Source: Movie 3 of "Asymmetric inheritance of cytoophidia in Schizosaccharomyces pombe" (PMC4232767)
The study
The authors film the metabolic enzyme CTP synthase, which makes the nucleotide CTP, in living Schizosaccharomyces pombe. In other organisms this enzyme can assemble into filaments called cytoophidia; in mammalian cells these were reported in both cytoplasm and nucleus.

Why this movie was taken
It follows live cells through the cell cycle, including division. CTP synthase is fused to YFP and expressed from its own promoter at its own locus, with no other copy; no drug treatment is described. The single greyscale channel shows YFP, so brighter means more CTP synthase. There is no separate marker for the nucleus or cell wall. Laser-scanning confocal, 63x objective; clock in h:min:s, scale bar 10 µm, one panel.

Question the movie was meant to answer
Where is CTP synthase before, during and after division, and how is it distributed between the two daughter cells?

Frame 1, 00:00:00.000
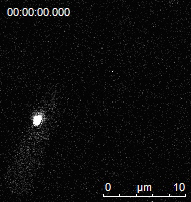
Fission yeast is a rod-shaped cell that grows at its tips, divides its nucleus without dissolving the envelope, and then builds a septum across its middle to make two similar daughters. CTP synthase converts UTP to CTP, using ATP and glutamine, and so supplies RNA, DNA and phospholipid synthesis. In other organisms its tetramers stack into filaments that bundle into cytoophidia, in equilibrium with soluble enzyme, and the effect on activity differs between species. Because the only CTP synthase here carries YFP, the signal reports the whole pool. The experiment asks whether an assembly is split, dissolved or passed intact to one daughter at division.

At the start, this cell holds its enzyme in two states: a dilute pool faintly filling the rod, and one very concentrated assembly about 1.5 µm long. The assembly looks compact, but a short filament seen end-on, or the glare of saturated signal, could give the same shape. The faint outline is roughly 13 µm long, near the usual division length, with the assembly off-centre toward one end. I see no septum, but without a wall marker I cannot exclude one, nor say whether the assembly is cytoplasmic or nuclear.

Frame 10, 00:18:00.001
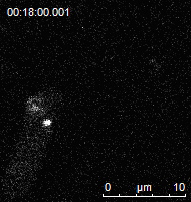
The cell holds at least two CTP synthase assemblies, although only one is usually in view. Already at 2 minutes a second, smaller focus, about 1.2 by 0.7 µm, lies some 4 µm from the large one, toward the other end of the cell; it is gone by 4 minutes. The large assembly turns granular at 2 minutes, is strong again by 4 and stays compact until 14. It then turns granular at 16 and is a weak haze about 2 µm across by 18. Meanwhile a small focus on the opposite flank, 2–3 µm from the large assembly, is faint at 12 minutes and bright at 16 and 18. It could be the focus seen at 2 minutes or a third assembly.

One reading is that the large assembly is dissolving and feeding the small one. However, the small focus came and went within two minutes while the large one dimmed and recovered, which is more easily explained by assemblies moving through the thin confocal slice. Soluble enzyme should also spread along the rod within seconds, yet the haze stays local, as expected of a defocused bundle. Partial loosening remains possible. No septum is evident, so this is not yet partitioning between daughters.

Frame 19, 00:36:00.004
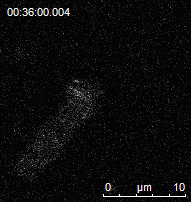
By 36 minutes the cell shows its CTP synthase almost entirely as a dilute pool filling a rod about 13–14 µm long, with neither assembly in compact form. The side focus is granular at 20 minutes, compact again at 22, hazy by 24, weakly visible at 30 and lost by 32. The end assembly fades to haze by 24 but tightens again into a granular focus about 1.5 µm across at 34, before leaving only faint patches near that end.

Filaments could be disassembling, but such brief recoveries fit assemblies moving in and out of the confocal slice better, especially as the whole cell is shifting. Defocus also explains why the haze stays local. The pool is roughly a quarter brighter at 24–34 minutes than in the first 14, while the rod's width hardly changes; this could be released enzyme or a slightly more central slice. Bleaching alone would not let the pool brighten and the assembly recover. I see no septum, so inheritance remains untested.

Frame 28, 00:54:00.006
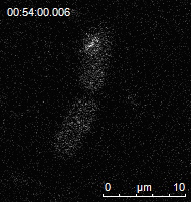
The cell divides into two daughters, each about 8 µm long, and the only assembly in view lies in one of them. The pool's profile along the rod develops a shallow dip near the middle at 46 minutes, a clear one by 48 and a deep gap by 50, probably the growing septum excluding enzyme. By 54 a gap of about 1 µm separates the halves, and they bend at the junction. In fission yeast, such bending usually means enzymes are digesting the septum to release the daughters. The soluble pool looks similar in both, as expected if cytokinesis simply divides the cytoplasm.

The assembly near the outer end of one daughter returns at full brightness by 38 minutes, just as the visible rod narrows, so a shift of the confocal slice probably brought it back. It is compact at 40, almost lost at 44, a bright rod about 2 µm long from 46 to 50, then thin and faint. Such rapid recovery favours movement through focus over disassembly and regrowth, and the elongated form supports a filament, sometimes seen end-on. This suggests unequal inheritance, but the sister could hold an assembly outside the slice. I cannot tell which earlier assembly this is.

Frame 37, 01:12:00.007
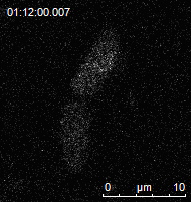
The daughter that held the filament again shows the only concentrated CTP synthase assemblies, while its sister shows only the dilute pool throughout. The filament near its outer end is gone from view by 56 minutes, but at 58 a focus lies centrally near mid-length, and it is only weak haze at 60–64. At 66 and 68 minutes a compact focus about 0.7–0.8 µm across lies toward one flank near mid-length; at 70 it is out of view and a broader patch, nearly 2 µm across, lies toward the opposite flank. By 72 only weak mid-cell haze remains. These quick exchanges, without obvious depletion of the pool, again favour passage through the confocal slice. The opposite positions suggest two assemblies, although one that moved could look the same. The focus at the margin at 66 minutes is probably cytoplasmic; the central one at 58 could be nuclear, which is a guess.

The daughters stay end to end but pivot at their junction, so septum digestion is probably under way and the walls may still be attached. The assembly-bearing daughter's pool often looks slightly brighter, especially around mid-cell, probably from out-of-focus assembly or tilt. Unequal inheritance gains support, but a hidden assembly in the sister remains possible.

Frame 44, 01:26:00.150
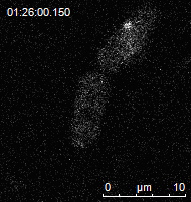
The assembly-bearing daughter holds at least two CTP synthase assemblies, because at 76 minutes both are in view at once on opposite sides near its mid-length, about 3 µm apart. One is compact; the other is a broader patch, probably slightly out of focus. This settles my earlier uncertainty over whether this daughter had one assembly or more.

Neither is distinct at 80 minutes, yet one side again carries a compact focus at 82 and 84, weaker by 86. Its repeated return to a similar place without obvious pool depletion fits a persistent filament shifting through the slice, though I cannot prove it is the same one. Their marginal positions suggest cytoplasm, but without a nuclear marker I cannot assign the broad patch.

The sister still shows only soluble enzyme, so both assemblies probably went to one daughter, as could happen if a few large objects are not actively shared out. The pair shift and pivot together, suggesting their walls remain joined.

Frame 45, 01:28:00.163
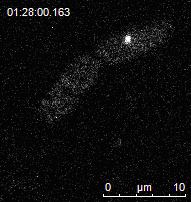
The assembly-bearing daughter again shows one compact, very bright CTP synthase focus, about 1 µm across, while its sister still has only the dilute pool. Because the focus strengthens sharply without the pool dimming to match in both daughters, an existing filament probably came into the confocal slice. Rapid bundling of enzyme is possible but less likely, since the whole pair also turned by roughly 25° in these two minutes.

The focus lies on the same flank as before but about 2 µm nearer the septum side, so either the filament slid along the cell or this is the second one. That weakens my earlier point about its return to a similar place. The mid-cell haze in this daughter has faded, as if out-of-focus assembly contributed to it.

The daughters turned almost as one unit, with the bend between them little changed, so their walls are probably still joined despite the gap in enzyme signal.

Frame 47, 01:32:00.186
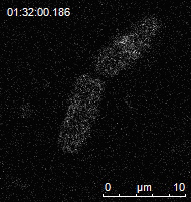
The bright CTP synthase assembly leaves view within two minutes, more likely by moving out of the confocal slice than by dissolving. At 90 minutes its daughter has only a broad mid-cell haze. By 92 that haze has resolved into two weak patches on opposite flanks, about 2 µm apart. Soluble enzyme should spread along the whole cell rather than stay local, although partial loosening of the bundles cannot be excluded.

One patch lies on the flank, and roughly at the distance from the septum, where the compact focus was, so it is probably that assembly defocused. The opposite patch recalls the pair at 76 minutes and modestly supports two persistent assemblies in this daughter, though both are only slightly above the noise.

The sister still shows only the dilute pool, consistent with unequal inheritance. Both daughters turned another 20° or so with little change in their bend, so they are probably still attached.

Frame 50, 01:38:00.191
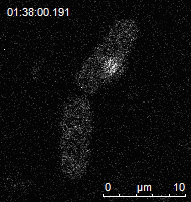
The assembly-bearing daughter again shows a strong local concentration of CTP synthase, now a granular patch 1.5–2 µm across near mid-length, on the inner side of the bend. Only weak mid-cell haze was visible at 94 and 96 minutes, so the patch brightened within two minutes. The soluble pool did not visibly dim, which again favours an existing bundle moving toward focus over new assembly. Its breadth suggests it is still slightly defocused, or a loose cluster. It lies about 4 µm from the septum, close to one of the two weak patches at 92 minutes, which supports that patch being real. The opposite one is not distinct now.

The sister still shows only soluble enzyme. The pair turned about 15°, mostly by 94 minutes, with the bend nearly unchanged, so they are probably still attached. Each daughter now measures nearly 10 µm, against about 8 µm at division; this probably reflects tip growth, though tilt and blurred edges make it approximate.

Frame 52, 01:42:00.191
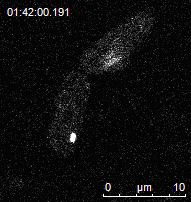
The sister daughter now also shows a concentrated CTP synthase assembly: by 100 minutes an intensely bright, compact filament, about 1 µm long, lies near its flank some 2.5 µm from its outer end, and it persists at 102 minutes. The other daughter keeps its broader patch, dim at 100 minutes and stronger again by 102, so enzyme is now concentrated in both.

The sister may have inherited a filament that stayed outside the confocal slice, or built one from its soluble enzyme after division. Assembly is now the stronger reading. She showed no focus in any view since the halves separated, and her pool falls by roughly a fifth between 98 and 102 minutes while the visible rod keeps its width of about 3.6 µm, as expected if soluble enzyme is being recruited. The other daughter's pool stays about level, which argues against bleaching. A small inherited seed, or some slice shift, cannot be excluded. If she did build it, both earlier assemblies may still have gone to one daughter.

The filament stays in nearly the same place but changes from lying across the cell to lying along it, more than the cell itself turns, so it is probably not rigidly anchored.

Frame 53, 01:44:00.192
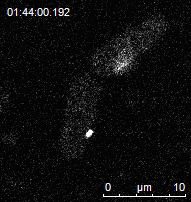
Both daughters keep their CTP synthase assemblies, and the sister's filament moves through its cell as an intact unit. It stays about 1 µm long and very bright while shifting roughly 1 µm relative to the cell, toward the flank and slightly toward the septum, and tilting by about 30°. The sister itself is displaced but hardly turns, so this rotation strengthens the view that the filament is not rigidly anchored. Thermal motion could explain it, as could motor-driven transport, since cytoophidium movement in fission yeast is regulated by the myosin V Myo52 (PMC11432437); one step cannot separate them.

The filament now lies at the very edge of the visible pool, which favours cytoplasm over a central nucleus, although the dim outline makes the true cell edge uncertain. The sister's pool drops further, to about 70–75% of its level at 98 minutes, with no narrowing of the rod and no matching loss next door. Recruitment into the filament therefore probably continues.

The other daughter's broad patch moves approximately with its cell, consistent with a slightly defocused bundle. The daughters remain end to end, so each probably keeps its own assembly.

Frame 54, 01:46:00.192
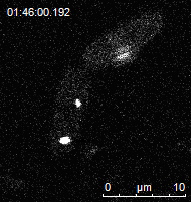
The sister daughter contains at least two CTP synthase assemblies: two compact, very bright ones now lie nearly 5 µm apart, one close to mid-length and the other under 2 µm from its outer end. Allowing for the cell's own shift, either would sit roughly 2.5 µm from the filament seen two minutes ago, so I cannot say which is that filament, although the mid-length one matches its size better. Simple splitting is unlikely, since the outer assembly alone looks larger than the original. The second may have entered the confocal slice only now, but the sister's pool has fallen to about 65% of its level at 98 minutes while the rod stays equally wide, so enzyme is probably still moving from the pool into these assemblies.

Both daughters now carry more than one assembly, yet this does not show equal inheritance: the sister's could have been built, at least largely, after division. The mid-length assembly could be nuclear or cytoplasmic. The other daughter's patch sharpens into a streak along its cell, consistent with a filament nearing focus, and its pool holds steady.

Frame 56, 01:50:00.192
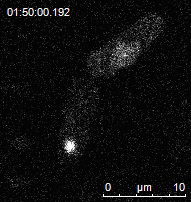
The sister daughter keeps one strong CTP synthase assembly under 2 µm from its outer end, while its mid-length assembly disappears by 108 minutes. The remaining assembly stays compact at 108, then turns rounder and granular by 110, as expected if an intact bundle tilts or drifts out of the confocal slice. Its larger apparent size might suggest that the two assemblies fused, but defocus would spread it in the same way, and I see no contact between them. The pool does not brighten as the mid-length assembly goes, so wholesale dissolution has little support.

In the other daughter, the streak fades by 108 minutes and is replaced at 110 by a mid-cell haze about 3 µm across. A defocused filament is still the simplest source, but this haze is about the size and position of a fission yeast nucleus, so nuclear enzyme deserves renewed consideration. Both daughters remain end to end, each with concentrated enzyme.

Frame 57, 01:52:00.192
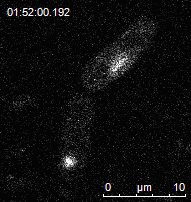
The other daughter's mid-cell haze draws in to a granular streak about 2 µm long, lying along the cell and slightly toward one flank. It stays near the haze's previous place once the cell's own shift is allowed for, so both are probably the same filament, now closer to focus. An evenly filled nucleus should not narrow into a streak within two minutes, which weakens the nuclear explanation I reopened at 110 minutes. A filament inside or beside the nucleus remains possible. Rebundling of loose enzyme could look similar, but the surrounding pool does not clearly dim.

The sister's assembly moves almost 2 µm with its cell and remains under 2 µm from the outer end, so this time it is carried along rather than sliding. It looks a little weaker and more granular, more like slight defocus than disassembly, since the sister's pool does not brighten. Each daughter therefore still keeps concentrated CTP synthase, and the pair remains end to end.

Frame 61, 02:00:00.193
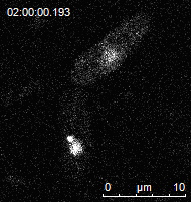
The sister daughter's two CTP synthase assemblies come together. At 116 minutes the large one lies near the outer end while a weak patch sits about 4 µm away, nearer the septum. By 118, two bright rods, about 1.8 and 0.9 µm long, are nearly end to end, and by 120 they touch or overlap in the image. The large one has moved about 2 µm inward relative to the cell, and the pair's alignment flips between the last two frames, so they are mobile rather than anchored. Diffusion or motor-driven transport could bring them together. In other systems cytoophidia can fuse end-to-end or side-by-side (PMC6220823), but here both remain distinguishable. Her soluble pool is now only about 55% as bright as at 98 minutes, while her rod's width has changed little and her neighbour's pool has not fallen, so much of her soluble enzyme has probably been drawn into the assemblies.

The other daughter's mid-cell streak gains a compact focus at one end by 114, becomes a line about 4 µm long with a bright tip at 118, then haze again by 120. This is probably one long filament tilted through the slice, or two end to end. Its return to haze again favours defocus over nuclear enzyme. Both daughters still carry assemblies and remain end to end.

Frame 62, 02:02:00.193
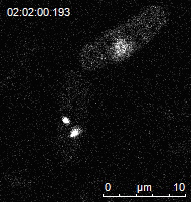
The sister daughter's two CTP synthase assemblies did not fuse. Between 120 and 122 minutes they separate again, from about 1.3 to 1.8 µm centre to centre, and a dark gap now lies between them. The contact I described at 120 minutes was therefore brief, or only an overlap made by blur from the larger one. Most of their 2 µm displacement matches the cell's own shift, so only about half a micrometre is relative motion, which could easily come from thermal jostling. No firm linkage seems to hold them together.

The larger assembly tightens from a granular patch into a rod about 1.5 µm long, with one sharp end and one fuzzy end. This suggests a filament tilted through the confocal slice, rather than loose enzyme rebundling.

The other daughter keeps a haze 2.5–3 µm across, carried with its cell. A defocused filament remains likeliest, though its nucleus-like size keeps nuclear enzyme possible. Both daughters still retain concentrated enzyme and lie end to end.

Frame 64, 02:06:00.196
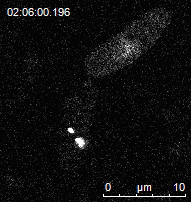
The sister daughter's two CTP synthase assemblies meet again and separate without fusing. Their centres close from about 1.9 to 1.2 µm at 124 minutes, when their edges touch, then return to about 1.9 µm by 126 with a dark gap between them. Both are compact at 124, so blur alone, which I offered for the 120-minute contact, explains this approach less well. Repeated meeting fits jostling in a confined space, although a loose tether could also keep them close. In other systems cytoophidia can fuse; here touching is evidently not enough.

The larger assembly goes from lying across the line between them, to round, to lying roughly along it. An intact filament tumbling, end-on midway, explains this better than rebuilding.

In the other daughter, the mid-cell haze weakens. Its filament probably drifted farther from the confocal slice, but the pool looks slightly more even, so partial disassembly remains possible.

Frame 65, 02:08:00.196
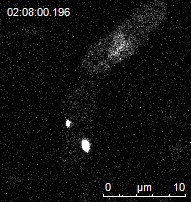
The sister daughter's two CTP synthase assemblies move well apart, from about 1.9 to 3.4 µm centre to centre, and now lie near opposite flanks. The smaller one moves about 0.9 µm in roughly the same direction as the neighbouring daughter. The larger goes the other way, toward the outer end, so it probably does most of the travelling inside the cell. This weakens the short tether I considered at 126 minutes and fits independently mobile filaments, although one step cannot separate diffusion from cytoskeletal transport.

Both assemblies stay compact. The larger becomes a solid, very bright body about 1.6 µm long, probably by coming squarely into focus, since the sister's pool does not clearly change in this step. That pool has been near half its level at 98 minutes since about 120, so recruitment may have approached a balance with release or new synthesis.

In the other daughter, the mid-cell haze strengthens again over nearly 3 µm. That argues against the partial disassembly I raised at 126 minutes and favours a filament drifting in depth, though nuclear enzyme remains possible.

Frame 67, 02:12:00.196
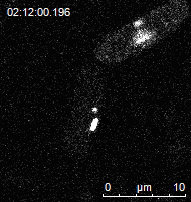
Both daughters now show at least two CTP synthase assemblies at the same time. In the other daughter, the mid-cell haze gathers into a stronger patch about 2.5 µm across with a streaky core. A compact focus also appears by 132 minutes on one flank, about 1.9 µm away. This recalls the pair at 76 minutes, and since the pool is unchanged it probably came into focus. The flank focus is probably cytoplasmic; the patch could be nuclear, which is a guess. Having concentrated enzyme on both sides does not mean that division delivered it to both: the sister's appeared only at 100 minutes, as her pool began to fall.

In the sister, only one broad body is visible at 130 minutes, as if her two assemblies overlapped or the smaller left the slice. By 132 two lie on the same flank near mid-length, about 1.8 µm apart. If identities hold, the smaller crossed the cell and the larger moved toward the septum, so both remain mobile, with no lasting fusion. The larger is now a straight rod, about 1.7 by 0.6 µm, as expected of a filament lying in the slice.

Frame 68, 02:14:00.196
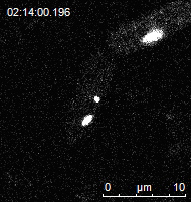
The other daughter's mid-cell patch becomes a very bright solid body, about 2.8 by 1.3 µm, lying along the cell toward its inner flank. The streaky core of two minutes ago probably came squarely into focus as one large bundle, or several side by side. This daughter's pool is unchanged, so sudden recruitment is unlikely, although its outer end now lies outside the view. The elongated, off-centre body makes diffuse nuclear enzyme an unlikely source of the earlier haze. The flank focus is gone, so it either left the slice or joined this body; no contact was seen.

In the sister, the two assemblies move apart again, from about 1.8 to 2.8 µm. The smaller roughly follows the cell's shift, while the rod moves differently and turns about 20°, so it remains mobile.

The last view therefore shows concentrated CTP synthase in both daughters, but probably by different routes. One has carried assemblies since division, with a steady pool. The sister showed none for 45 minutes, then gained two as her pool fell by about half, which favours unequal inheritance followed by new assembly. Depth changes still prevent an exact count, and an unseen inherited filament or seed cannot be ruled out.

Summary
Fission yeast keeps CTP synthase, which makes CTP for nucleic acid and lipid synthesis, as a dilute pool plus dense, mobile assemblies that are probably filament bundles. At 0 min one rod-shaped cell, about 13 µm long, shows one compact assembly; a second flashes into view at 2 min, and a small flank focus is bright at 16–22 min. They fade by 24–36 min, with a partial return at 34, and one is back at full brightness by 38 min, so most likely they leave the thin confocal slice. A dim band crosses the middle by 48 min and a deep gap by 50, separating two daughters with similar pools. For the 45 min after 54 min, concentrated enzyme is visible in only one daughter, including two assemblies together at 76 min. From 100 min the sister also shows a bright filament, and from 106 min two, while her soluble pool falls to about half by 120 min and her neighbour's does not. Her assemblies shift, rotate, meet near 120 and 124 min, and separate. At 134 min she holds a rod and a smaller focus, while the other daughter holds a large elongated body. Most sudden appearances fit movement into focus, but the sister's probably reflect new assembly.

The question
The movie answers this partly. Before division, CTP synthase is both diffuse and concentrated in one or two visible assemblies (0–22 min). During division, the diffuse enzyme is shared about evenly, while the only visible assembly lies in one half (48–54 min). Afterwards, that daughter alone shows assemblies until 98 min, and both do from 100 min, most clearly at 104, 132 and 134 min. The simplest reading is unequal inheritance of assemblies, followed by the sister building her own from the soluble pool she received. A single slice cannot exclude a hidden inherited filament or seed, give exact numbers, or assign assemblies to nucleus or cytoplasm.

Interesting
1. The sister's pool drops from about equal to her neighbour's at 98 min to half of it by about 120 min, starting as her first filament appears, while her visible width stays near 3.6 µm. This favours recruitment over bleaching or a shallower slice; I am fairly confident, but have no 3D data. Whole-cell 3D intensity measurements and photobleaching recovery (FRAP) of single bundles would test it. So would a tag that cannot dimerise, since GFP dimerisation promotes CTPS filaments in human cells (PMC6220823).

2. The sister's assemblies meet without lasting fusion and move relative to the cell (104–134 min). They may be free bundles jostled by diffusion, or carried by motors: cytoophidium transport in fission yeast is regulated by the myosin V Myo52 (PMC11432437). I am fairly sure of the mobility, unsure of its cause. Fast 3D tracking with actin drugs or myosin V mutants would test it.

3. The daughters stay end to end for more than 80 min after the gap appears, while lengthening from about 8 µm to roughly 11–13 µm. Separation may be slow, through the tag, light exposure or strain, or the mount may simply hold separated cells together. Position is certain, attachment is not. A wall stain and an untagged control would test it.

